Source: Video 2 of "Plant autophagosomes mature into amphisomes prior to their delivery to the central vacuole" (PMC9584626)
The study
The authors look for proteins that act on plant autophagosomes after they form, and examine CFS1, a FYVE and SYLF domain protein found in a screen for proteins associated with the autophagosome marker ATG8, mostly in Arabidopsis thaliana roots.

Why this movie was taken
It is part of the description of where CFS1 is in living cells. It shows root epidermal cells (elongation zone) of a 5-day-old Arabidopsis seedling, kept for 1 h in medium with 150 mM NaCl to induce autophagy. Green is NBR1-GFP, an autophagy receptor used as an autophagosome marker, under its own promoter. Magenta is mCherry-CFS1, under a ubiquitin promoter, in a line made by crossing with the cfs1 mutant carrying this construct. Overlap of the two colours appears white. Single merged panel, spinning disc confocal, both colours recorded at the same time by two cameras. One image per second for 60 s, with a clock printed at top right; the file repeats many frames. Scale bar 10 µm.

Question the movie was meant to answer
How do the positions and movements of the CFS1 and NBR1 signals compare over time?

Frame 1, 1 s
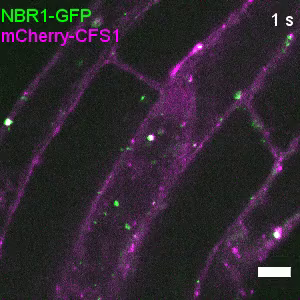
These root epidermal cells are elongating, and a large central vacuole, unlabelled and dark, presses the cytoplasm into a thin layer along the walls. In selective autophagy, NBR1 binds ubiquitinated cargo and ATG8 on the growing membrane; the closed autophagosome then carries both to the vacuole for degradation, sometimes after fusing with endosomes. CFS1 has a FYVE and a SYLF domain. In earlier work its SYLF domain bound both actin and PI3P, a lipid of endosomes and autophagic membranes, and CFS1 sat on a subset of ESCRT-positive late endosomes (PMC5561093). The movie asks whether CFS1 rides on the same moving structures as NBR1 or only meets them.

After an hour in salt, NBR1 is gathered into discrete puncta, consistent with induced autophagy, though no unstressed cell is shown. CFS1 is partly diffuse in the cytoplasm, probably a soluble pool, and partly in puncta and elongated patches along the cell edges. A few of the brightest bodies carry both proteins, while other NBR1 puncta have little detectable CFS1 and many CFS1 puncta lack NBR1; the latter could be late endosomes. Some signals sit side by side, which could mean adjoining compartments or separate domains of one. CFS1 therefore marks only a subset of NBR1 bodies here, and one frame cannot distinguish shared membrane from chance proximity; joint movement would.

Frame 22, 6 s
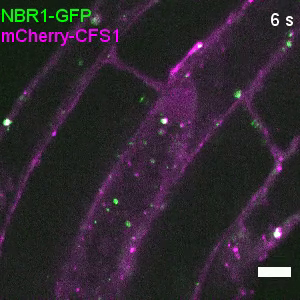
The brightest body carrying both proteins in the central cell is now being transported, and NBR1 and CFS1 travel together. It barely moves for about 2 s, then covers roughly 6 µm in the next 3 s, toward the broad region of diffuse CFS1 signal. Neither signal is left behind, and since both were recorded simultaneously, this co-movement favours a shared or tethered compartment over chance proximity. A start followed by directed travel near 2 µm/s suggests transport along actin by myosin or with cytoplasmic streaming, as known for other plant organelles, though neither is labelled here.

On its way it passes close to a fainter body with both signals, then separates, so contact gives no visible fusion. The other bright double-labelled bodies stay almost in place, as do several NBR1 bodies with little CFS1. CFS1 association therefore does not by itself predict movement; local tethering or access to tracks probably matters more.

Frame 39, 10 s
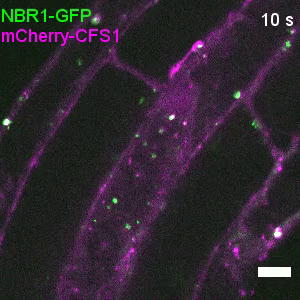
Transport now involves a second double-labelled body. A small one beside the elongated CFS1 patch travels about 7.5 µm along that patch in 4 s, at roughly 1.5–2.5 µm/s, and keeps both signals, although their balance flickers. Meanwhile the bright central body slows to about 0.6 µm/s without losing either protein, so NBR1 and CFS1 stay together at different speeds. This strengthens the case for a shared or tethered compartment, with speed probably set by intermittent motor engagement or local streaming.

NBR1 can also move with little detectable CFS1: one such body near the cell's side shifts about 3 µm. The cortical NBR1 bodies and other bright double-labelled ones hold nearly still.

The CFS1 patch thins in the middle and swells at both ends, with an NBR1 spot remaining at one end beside CFS1. It is probably a deformable membrane cluster or crowded cytoplasm; this frame cannot tell which. A CFS1-only punctum in the neighbouring cell disappears within about a second, more likely leaving the focal plane than being degraded.

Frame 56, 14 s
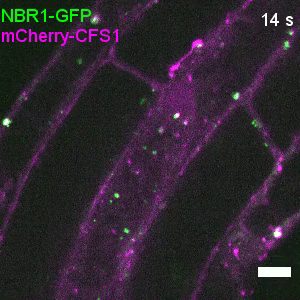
The central cell's autophagosome population is now in mixed motion, and shared CFS1 still does not set the speed. The bright double-labelled body creeps about 1 µm over 3 s, then nearly as far in the last second, keeping NBR1 and CFS1 together. The small double-labelled body runs past the end of the CFS1 patch, covering about 6 µm in uneven steps while both signals fade, probably as it leaves focus. Each protein also moves without the other: a CFS1-only punctum holds, then moves about 2 µm toward the patch, and a small NBR1 body with little CFS1 appears to meet a larger one and emerge on its far side, suggesting passage rather than fusion.

At the cell's edge, a CFS1 punctum appears within about 1.5 µm of an NBR1 spot and stays there, suggesting neighbouring compartments rather than one shared membrane.

The CFS1 patch keeps its thin bridge, while its NBR1-free end divides into beads. This fits a deforming membrane cluster slightly better than crowded cytoplasm, without proving it.

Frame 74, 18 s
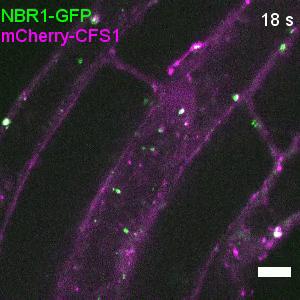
CFS1 is increasing on two NBR1 bodies that stay within view. The junction body, nearly still, now carries about 1.5 times the CFS1 it had in the first seconds, with NBR1 changing much less. In the central cell, the large NBR1 body that began with hardly any detectable CFS1 now carries at least twice as much, while its NBR1 dims slightly. NBR1 first and CFS1 later is what recruitment to an existing autophagosome would give; a slight focus change that reveals a CFS1-bearing side could look the same.

The bright double-labelled body slows from about 0.9 to 0.3 µm/s at the near margin of the broad diffuse CFS1 region, with both proteins together. In this body and the junction body NBR1 extends slightly to the same side, and the cytoplasm along the cell edges shows the same 0.2–0.3 µm offset, so camera misalignment is the likelier cause than separate membrane domains.

Other NBR1 bodies move independently: one creeps about 1.5 µm along the cell edge toward the junction, while a small one with little CFS1 closes on the large NBR1 body and ends beside it, still distinct. That is contact, not demonstrated fusion.

The CFS1 patch keeps its thin bridge. At its upper end CFS1 now flanks the NBR1 spot and the two shift together by about 1 µm, suggesting a physical link; the NBR1-free end shifts as separate beads. This favours connected or clustered membranes over loose cytoplasm.

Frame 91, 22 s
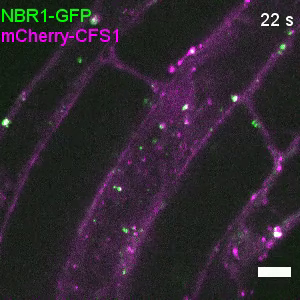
The bright double-labelled autophagosome creeps on at about 0.4 µm/s into the diffuse CFS1 region, covering about 1.7 µm with NBR1 and CFS1 together. The fainter double-labelled body and a CFS1-rich punctum nearby shift about 1 and 0.5 µm the same way, while the junction body hardly moves, its CFS1 still rising. Slow local cytoplasmic flow could explain this better than a motor on each body.

NBR1 and CFS1 that merely lie side by side can part. One small NBR1 body pulls away from both an NBR1 neighbour and an adjacent CFS1 punctum, widening the latter gap from about 1 to 2 µm. That pairing was therefore chance proximity or a brief contact.

The CFS1 patch shortens from about 11 to 8 µm as its NBR1-containing end rounds up and retracts, both proteins together. In the last second it leaves a CFS1-only bead behind. This favours a deforming, possibly tubular membrane cluster, though its identity remains unknown.

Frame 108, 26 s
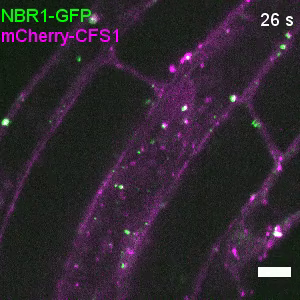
The CFS1 patch is compacting around its NBR1-containing part. NBR1 and CFS1 at that end move together about 2.3 µm toward the NBR1-free end, while the CFS1 middle bead draws about 1 µm the opposite way, so their spacing falls from about 5 to 2 µm. The outlying CFS1 beads on both sides stay put, now separate from the main body. This fits a retracting tubule or vesicles gathering on actin, and CFS1 now surrounds the NBR1 spot; fusion is not shown.

The bright double-labelled body creeps only about 0.3 µm in 4 s, still carrying both proteins, while the fainter one continues at 0.2 µm/s. Lower in the cell, a small NBR1 body and a CFS1 punctum move in opposite directions and pass about 1.4 µm apart without joining. Such opposing traffic weakens the earlier idea of one shared local flow, favouring separate tracks or narrow streams.

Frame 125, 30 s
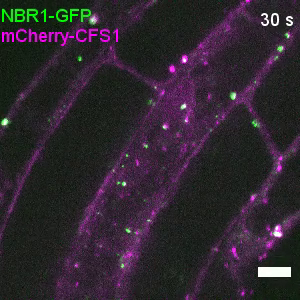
The CFS1 patch finishes compacting: the middle bead joins the NBR1-containing part within about 2 s, leaving one rounded body with NBR1 inside a CFS1-rich surround. It then holds still, as does the CFS1-only bead about 5 µm away, so retraction seems to be over. Membrane coalescence or vesicle clustering below the resolution limit could both produce this.

In the central cell, a CFS1 punctum appears to change NBR1 neighbours. It starts about 1.4 µm from one small NBR1 body, which leaves without it, covering some 3.7 µm in 4 s. A second NBR1 body meanwhile closes its gap to the punctum from about 3.7 to 0.5 µm, until the signals partly overlap. This could be CFS1-bearing membrane docking with an existing NBR1 body, but it is one frame of contact, and earlier contacts came apart.

The bright double-labelled bodies shift less than 1 µm, keeping both proteins. On the junction body, however, CFS1 falls by about a fifth while NBR1 holds steady, so the earlier rise there is not lasting; CFS1 may be exchanging, or focus may be shifting. Two close NBR1 bodies lower down move about 1 µm together without merging, suggesting a tether or shared flow.

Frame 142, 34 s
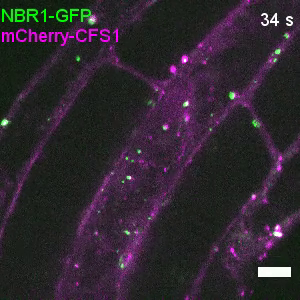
The apparent docking of CFS1 with the small NBR1 body in the central cell does not last. The two stay in contact for about a second, then move in opposite directions, about 2 µm apart at 32 s and over 5 µm apart by 34 s. The earlier idea of CFS1-bearing membrane joining this NBR1 body is therefore not supported; chance crossing or a brief tether is more likely.

The bright double-labelled autophagosome, by contrast, shifts about 1 µm with NBR1 and CFS1 together. This difference separates lasting association from passing contact, although how CFS1 first joins remains unseen.

NBR1 traffic stays intermittent. One tiny body barely moves for 3 s, then covers about 2.4 µm in the last second, as expected for brief motor engagement or entry into a streaming path. The two close NBR1 bodies lower down again move the same way without merging.

The compacted CFS1 body keeps its NBR1 core and its spacing from the CFS1-only bead, so retraction has ended for now.

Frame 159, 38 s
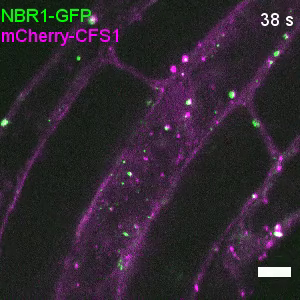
A stationary CFS1 punctum at the edge of the neighbouring cell becomes double-labelled. CFS1 has been bright there for well over ten seconds with only weak NBR1; between 35 and 37 s NBR1 rises by more than half at the same spot, with CFS1 unchanged and no separate NBR1 body seen arriving from the side. Here NBR1 follows CFS1, so an autophagosome may have docked on a CFS1-bearing compartment from above or below, or one body carrying both may be shifting through focus.

The bright double-labelled autophagosome in the central cell creeps about 1 µm in 4 s with both proteins together, while the compacted CFS1 body and its bead stay put. Lower in the cell a small body with NBR1 and CFS1 at the same point runs about 5–6 µm from 35 to 38 s, near 2 µm/s. Lasting association therefore persists in both moving and resting bodies.

A small body appears in place about 3 µm from the bead: faint CFS1 is visible at 35–36 s, then CFS1 and NBR1 together from 37 s. CFS1 recruitment is possible, but a body rising into focus fits this speed better.

CFS1 also travels without detectable NBR1: elsewhere in the neighbouring cell a punctum moves about 4 µm along the edge, then stops by 37 s. Passing contacts still come apart: a CFS1 punctum and a small NBR1 body about 1 µm apart at 35 s end over 2 µm apart. The close NBR1 pair also widens from about 2 to 3.6 µm, weakening the earlier suggestion of a tether.

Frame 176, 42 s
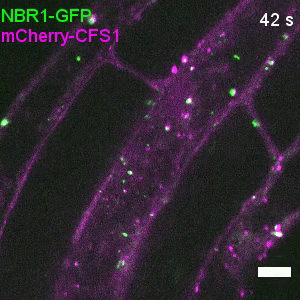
Local transport now carries autophagosomes and CFS1-bearing compartments alike. The small double-labelled body near the CFS1-only bead leaves after 39 s at about 1.1 µm/s with NBR1 and CFS1 together, so its two signals were not a chance overlap. A CFS1 punctum nearby starts in the same second and moves about 3 µm in a broadly similar direction. The compacted CFS1 body and bead beside them hold still, probably tethered outside a narrow stream, though separate motors could also explain this.

Lower in the cell, the other small double-labelled body travels a further 7 µm, its NBR1 and CFS1 peaks coinciding, and comes to about 3 µm from a nearly stationary NBR1 body with little CFS1. Both proteins thus share a second independent run. Two NBR1 bodies slide 2–3 µm along the cell edge toward the junction, slowing without merging; the larger stops next to a nearly stationary CFS1 punctum.

The bright double-labelled body barely moves, while the junction body creeps about 0.7 µm, both still carrying NBR1 and CFS1. The double-labelled punctum of the neighbouring cell also stays in place with NBR1 bright.

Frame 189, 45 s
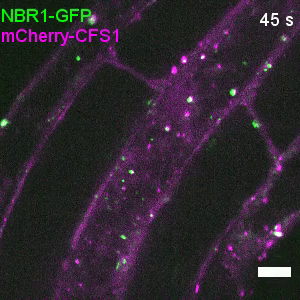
The small double-labelled body near the compacted CFS1 patch is still being transported, which strengthens the case for NBR1 and CFS1 sharing an autophagosome or being firmly tethered. It covers about 4.7 µm in 3 s, fastest from 43 to 44 s (about 2.3 µm/s) and then slowing, without either signal dropping off. The nearby CFS1 punctum goes the same way at roughly half the speed, with a faint NBR1 spot staying about 1.4 µm from it. Different speeds along one direction could mean separate motor-driven runs or uneven streaming; the compacted CFS1 body and its bead remain still beside them.

The double-labelled body lower in the cell pauses after its long run, shifting only about 1 µm in 3 s and keeping both proteins, still more than 2 µm from the small NBR1 body ahead. It has therefore approached that body without joining it. In the neighbouring cell the stationary double-labelled punctum loses signal, CFS1 falling first and NBR1 by 45 s; a body leaving focus at a tilt would do this, and so would CFS1 release, which one plane cannot separate.

An NBR1 body with no detectable CFS1 moves about 3 µm another way and fades, probably leaving focus. The bright double-labelled and junction bodies barely move, keeping both proteins.

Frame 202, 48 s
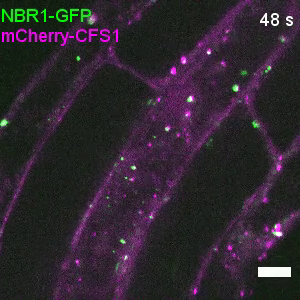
The small double-labelled body is slowing, yet NBR1 and CFS1 still travel together: it covers about 1.3 µm in the first second and only another 1.1 µm over the next two. The shared unit therefore survives both fast and slow phases, as expected if a motor or local streaming acts on one compartment. The junction body now creeps steadily at about 0.5 µm/s with both proteins, while the bright double-labelled body and the compacted CFS1 body stay put.

Lower in the cell, the other double-labelled body moves again, closes on the small NBR1 body to about 1.3 µm at 47 s, then passes it and stands almost 2 µm away. They probably follow the same path at different speeds, and the approach brings no lasting association. At the cell's side below, another NBR1 body slides about 1 µm and overlaps a strong CFS1 spot from 46 s, which could be joining or a passing overlap.

Near the junction, a faint NBR1 body without detectable CFS1 vanishes at 46 s, and one reappears brighter about 1.3 µm away at 47 s. If it is the same body, it left and re-entered focus rather than being degraded.

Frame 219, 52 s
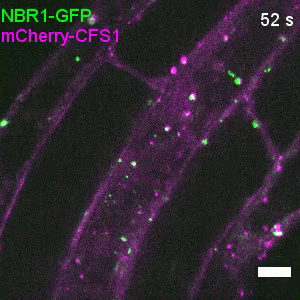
The small double-labelled autophagosome has picked up again, so its slowing at 48 s was a lull within one run. It covers about 6.6 µm in 4 s, fastest from 49 to 50 s (about 2.2 µm/s), with NBR1 and CFS1 together although NBR1 looks dimmer at the end. Intermittent motor engagement or uneven streaming could set this pace. The compacted CFS1 body and its bead remain still alongside, while the nearby CFS1 punctum blurs away, probably out of focus.

The junction body pauses, then shifts about 2 µm with both proteins. An NBR1 body with little CFS1 closes on it from about 5 to 3 µm and draws alongside, still distinct; it ends elongated, perhaps through movement during exposure or as two close bodies.

Lower in the cell, an overlap of NBR1 and CFS1 at the cell's side comes apart. The NBR1 body leaves after 50 s, moving nearly 2 µm by 52 s, and the CFS1 on it drops by about half while CFS1-rich material stays behind; this overlap of some 5 s was a passing one. The other double-labelled body vanishes in the last second while its NBR1 neighbour stays, probably leaving focus, which again shows that those two were separate.

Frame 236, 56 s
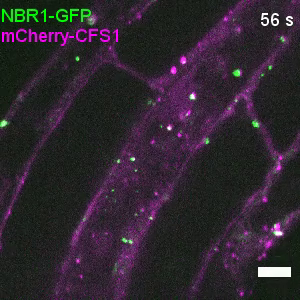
Two NBR1-bearing bodies come into possible contact near the cell junction. The small one that had drawn alongside the junction body contracts from its elongated shape to a compact spot within a second, favouring motion during exposure over two bodies. Its gap then narrows from about 4 to 2.8 µm by 55 s, and in the last second the junction body moves about 1.2 µm towards it and no separate spot remains. The junction body now bulges slightly on one side, with CFS1 still at its opposite edge. Its NBR1 signal rises by only about a third of what the small body carried, so overlap with partial loss from focus fits at least as well as docking or fusion, although the brightest pixels are near saturation.

The small double-labelled body travels another 4.4 µm, slowing from about 1.4 to 1 µm/s, with faint NBR1 still alongside CFS1. The compacted CFS1 body and its bead stay put.

Lower in the cell, two NBR1 bodies close from about 4 to 2 µm, then stop without merging, so proximity alone does not bring fusion.

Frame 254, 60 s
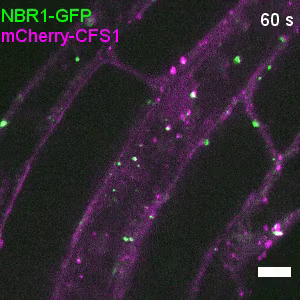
The junction body is now carried about 4 µm away from the junction, slowing from about 1.8 to 0.6 µm/s, as expected for fading motor drive or weakening streaming. NBR1 keeps faint CFS1 at its edge throughout. The small NBR1 body it met does not separate again, but the junction body returns to about the size and NBR1 signal it had alone before contact. Loss of the small body from focus therefore fits better than fusion, which is not excluded.

CFS1 also moves on its own: a faint punctum travels about 3 µm toward the CFS1 cluster beside the bright double-labelled body, which resolves into more distinct puncta. The newcomer stays separate from it. The bright and fainter double-labelled bodies barely move and keep both proteins, while the close NBR1 pair lower in the cell still does not merge.

Over the minute, CFS1 stays with a subset of NBR1 bodies through motion and rest, supporting a shared or tethered compartment, whereas most side-by-side contacts that could be followed came apart. CFS1 did rise on NBR1 bodies in the first 20 s, as recruitment would require, but a focus change could do the same. Whether any body reaches the vacuole was not seen.

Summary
NBR1 binds ubiquitinated cargo and is enclosed with it in autophagosomes bound for the vacuole; CFS1 binds the membrane lipid PI3P and, through its SYLF domain, actin (PMC5561093). In these salt-treated cells, NBR1 forms discrete bodies within thin peripheral cytoplasm. CFS1 is partly diffuse, partly in puncta, and only some bodies carry both. One bright double-labelled body in the central cell runs about 6 µm between 3 and 6 s, then slows, ending about 18 µm from its start at 60 s with both proteins. Two small ones also run with both proteins, one for about 12 µm between 35 and 42 s, the other from 39 to 56 s at up to about 2.3 µm/s. Others hardly move, so CFS1 does not set speed; actin–myosin transport or streaming probably does. A CFS1 patch with an NBR1 core compacts between about 18 and 30 s, then rests. Most followed side-by-side contacts come apart, and a possible docking near the junction at 56 s is more likely overlap and loss from focus. CFS1 rises on two NBR1 bodies in the first 20 s, a possible but unproven recruitment; vacuolar delivery was not seen.

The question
NBR1 and CFS1 positions partly coincide: some bodies carry both, many CFS1 puncta lack detectable NBR1, and several NBR1 bodies show little CFS1. Where both are present, they usually move and rest together. The central body shows this from 1 to 60 s, and two small bodies through pauses and runs between 35 and 56 s. Simultaneous recording excludes a delay between channels as the cause. Merely neighbouring or overlapping signals move independently, as at 24–26 s, 32–34 s and 50–52 s. The movie therefore clearly shows lasting co-movement for a subset, but only partly defines the relationship: it cannot distinguish one membrane from tethered compartments, or prove when CFS1 arrives.

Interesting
1. The CFS1 patch draws in around its NBR1 core (18–30 s). It may be a retracting tubule or vesicles clustering on actin, which CFS1 can bind in vitro (PMC5561093). I am confident of the compaction, not of its cause. Membrane and actin markers, actin depolymerisation and super-resolution imaging could test this.

2. The balance of the two proteins on a body changes within tens of seconds. A large NBR1 body in the central cell goes from almost no CFS1 to more than double that signal by 20 s and keeps it; the junction body's CFS1 nearly doubles by about 23 s, then falls below its starting level. In the neighbouring cell a stationary CFS1 punctum gains strong NBR1 at 35–37 s and loses both by 46 s, and NBR1 fades by almost half in the compacted body after 28 s. Arrival and exchange of CFS1, docking, or GFP quenching after endosomal fusion could explain these. I am confident of the changes, not of their cause: diffuse CFS1 stays steady, against general bleaching, but focus shifts and saturated pixels remain. Z-stacks, unsaturated single-channel images, a pH-tolerant NBR1 tag and concanamycin A would help.

3. CFS1 lies slightly to the same side of NBR1 in most bodies. Cytoplasm along the cell edges shows a similar offset of about 0.2–0.3 µm, so most of this is probably camera misalignment. Two cases exceed it or point elsewhere: the upper of two touching bodies in the neighbouring cell, from about 42 s, and the compacted body, where NBR1 sits off-centre. These may be CFS1-rich domains or attached endosomes, with low confidence. Bead calibration, endosomal markers and correlative electron microscopy could decide.

